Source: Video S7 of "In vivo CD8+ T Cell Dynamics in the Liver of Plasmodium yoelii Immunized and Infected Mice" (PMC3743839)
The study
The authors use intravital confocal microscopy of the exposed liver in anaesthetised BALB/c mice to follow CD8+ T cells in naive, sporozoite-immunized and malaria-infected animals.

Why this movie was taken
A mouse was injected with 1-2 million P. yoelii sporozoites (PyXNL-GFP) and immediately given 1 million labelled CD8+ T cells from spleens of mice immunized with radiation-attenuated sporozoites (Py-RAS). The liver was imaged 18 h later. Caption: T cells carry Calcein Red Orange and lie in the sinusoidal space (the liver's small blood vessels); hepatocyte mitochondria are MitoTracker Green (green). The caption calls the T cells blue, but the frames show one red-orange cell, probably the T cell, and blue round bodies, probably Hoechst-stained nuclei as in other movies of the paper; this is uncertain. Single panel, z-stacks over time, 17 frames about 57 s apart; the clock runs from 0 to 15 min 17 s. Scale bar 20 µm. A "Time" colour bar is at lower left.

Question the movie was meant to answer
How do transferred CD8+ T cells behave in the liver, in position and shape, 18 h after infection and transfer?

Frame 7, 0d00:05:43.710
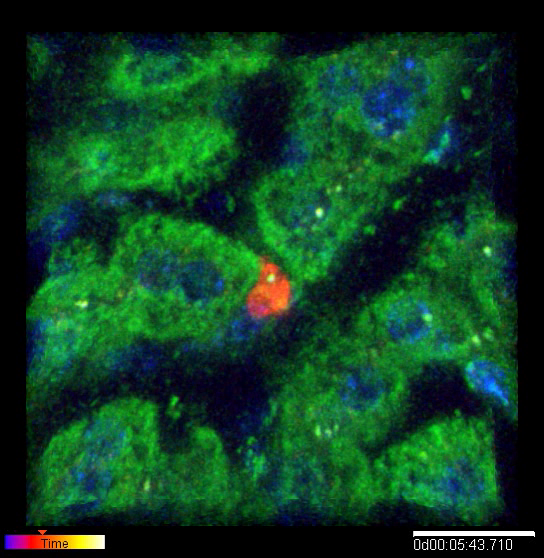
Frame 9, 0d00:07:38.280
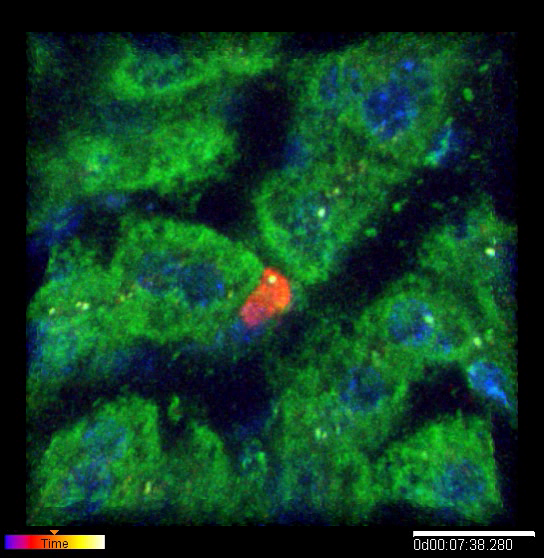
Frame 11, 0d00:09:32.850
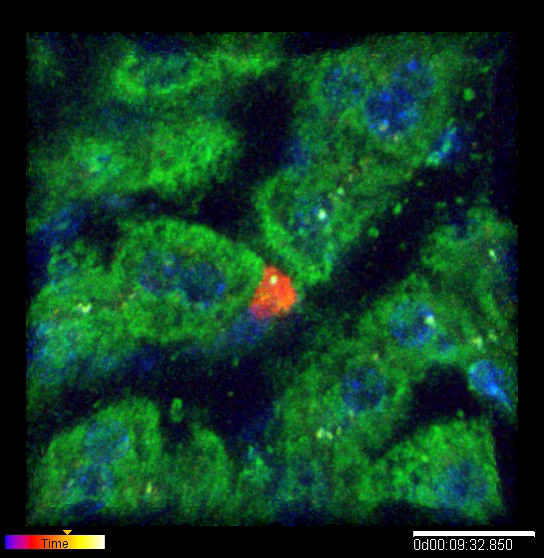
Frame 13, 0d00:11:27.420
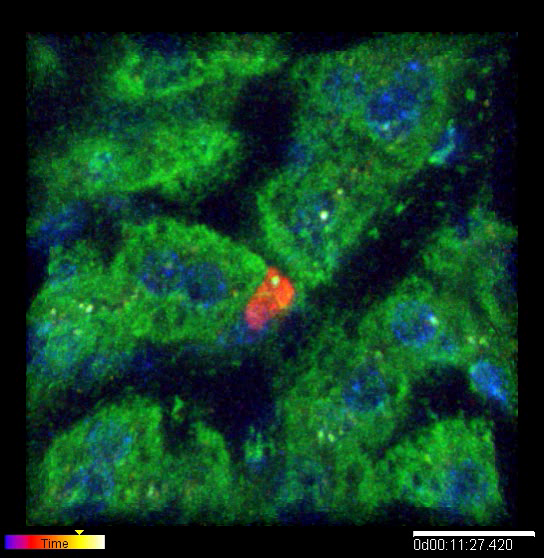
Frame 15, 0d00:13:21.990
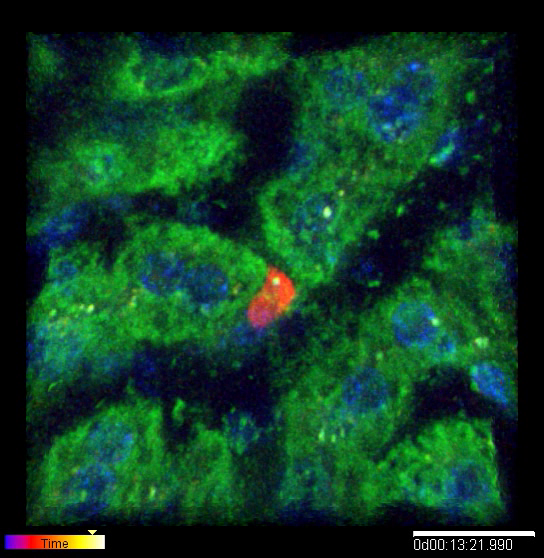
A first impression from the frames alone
Tip advance and withdrawal alternates almost every frame after a quieter start. In frames 2-5 the tip stays withdrawn and only creeps forward. From frame 7 to frame 16 it is advanced in odd frames and withdrawn in even frames, by about 0.5 to 2 µm, while hepatocyte edges hold still. An unbroken run at the sampling limit is more regular than expected from irregular probing. Inference: the cell may have switched into a contraction cycle with a period near 2 minutes, or a faster cycle may be aliased by the 57 s interval. A z-scan that alternates direction would sample the cell at unequal times and could also produce odd-even differences in a moving cell while static hepatocytes look fixed.

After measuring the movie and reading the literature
Parked liver T cell rocks back and forth
One cell, probably a T cell, parked in a small liver vessel keeps changing shape, and for ten minutes its tip is forward in every other picture, but pictures one minute apart cannot tell a steady beat from irregular fidgeting.

What could not be tested comes first. The claim of a cycle needs faster imaging, raw z-stacks and scan metadata; none is available. A repeat was sought and not found: 0 of 5 other movies gave a significant one in a verified T cell, though S1, S3 and S4 are poor tests.

One calcein-labelled cell, probably a transferred CD8+ T cell, sits in a sinusoid beside a gap between two hepatocytes. The first reader saw its tip advance in odd frames and withdraw in even ones. For this one cell that holds. With hepatocytes aligned, the tip sits at 4.69-6.22 µm in odd frames and 3.43-4.24 µm in even frames of 7-16, and eleven successive steps change sign at every threshold tried. Frames 2-5 are quieter, though frame 1 is advanced. More than the tip takes part: the centroid shifts about 0.6 µm and the long axis turns 11.5 degrees, with no clear change in projected area. A bright granule within the outline stays within 0.02 µm, but may lie at another depth.

Tissue movement does not explain it. Hepatocyte patches alternate by 0.02 µm or less, the tip by 1.1 µm. Small signals went the other way: one patch beside the tip shifts 0.017 µm in step with it, some bright spots vary by parity, and tissue odd-even amplitude exceeds its controls, perhaps from filtering. An alternating z-scan is unlikely, since tissue texture is most alike in neighbouring frames while the cell's is most alike in every second frame, but scan direction is not in the Methods read. Flow-driven rocking is open.

The rhythm is where the claim weakens. Random positions reverse at two steps in three, and shuffling gives a run this long about 3% of the time; the figure of 0.002 uses a window chosen after looking. The period equals the sampling limit, so even a true rhythm could be an alias. Against the irregular reading, positively correlated motion would make the run rarer (0.4-1.9%), and the S5 T cell alternates for seven steps, not beyond chance.

Seen: one parked cell rocks and changes shape. Inferred: that it does so irregularly (about 62%); a true or aliased rhythm is about 20%. Whether the movement is active is untested.

The source paper reports this group as slow (0.68 µm/min) and 96% arrested, and its Fig 7 plots only speed and arrest. Alternating protrusion and retraction is ordinary amoeboid behaviour (PMC2864235). What is left as new is a single example of it in an arrested liver cell, in a limited search.

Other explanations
1. True oscillator near 1.9 min, or a faster one aliased by the 57 s interval: about 20%. For: complete odd-even separation; lag correlations -0.55, 0.45, -0.54, 0.43 over frames 7-16. Against: 1 cell, about 5 cycles, exactly at the sampling limit, about 3% by chance without a chosen window, no repeat elsewhere. 
2. Alternating z-scan direction: about 5%. Against: static tissue is more like the next frame than the one after (green 0.851 at lag 1, 0.814 at lag 2), while the same measure in the cell's red channel does show the alternation (0.903 and 0.932); unequal sampling times alone would not hold an irregularly moving tip forward in one parity. Remaining: ongoing drift could hide a weak effect in tissue, scan direction is not given in the passages read, and it could combine with a fast rhythm. 
3. Breathing, drift or focus shift: about 3%. Against: hepatocyte patches within 0.02 µm while the tip moves 1.1 µm. For: the small parity signals in one patch and some spots. 
4. Passive rocking by varying sinusoidal flow: about 10%. For: another mobile green-blue body nearby appears at frame 6, about when the run starts. Against: that body shows no odd-even pattern (p 0.84 and 0.74), but its outline is rough and it is a poor flow meter. Flow was not imaged.

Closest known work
Nearest opened: PMC2864235 (opened at search-word passages): amoeboid cells with alternating periods of protrusion and retraction, highly stochastic; same kind of behaviour, but not a T cell in liver. Left as new: only that one arrested, probably T, cell in a liver sinusoid rocks in place while counted as immobile. 
PMC3743839 (opened; source): same cell group, reported as arrested; no shape dynamics. 
PMC9580869 (opened at passages): CD8 T cells in malaria-infected liver, speeds and arrest; the passages read give tracks, no shape cycle. 
PMC7380942 (abstract only): Rac1/Rho oscillations drive protrusion and retraction in migrating cells. 
PMC5647329 (abstract only): ROCK-dependent intermittent T cell migration in lung. 
From memory, unchecked: an early two-photon lymph node study described roughly 2 min lunge-and-pause of T cells.

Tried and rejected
Threshold or colour-bleed artefact: same signs at 12 settings. Drift: up to about 9 px, smooth, removed. Duplicate frames: none here by frame difference; S3 and S1 hold near-duplicate pairs. Two-set z sampling: lag test negative. Granule in the upper hepatocyte (0.26±0.11 µm, correlation 0.65): one of 59, others vary as much, so not taken as pushing. S5 liver-stage outline as artefact control: changes size but no parity; one S5 nucleus has a small x contrast (-0.049±0.017 µm), unexplained. S3 shape tracking by threshold was noisy and often lost cells. First registration script failed on a library argument and was rerun.

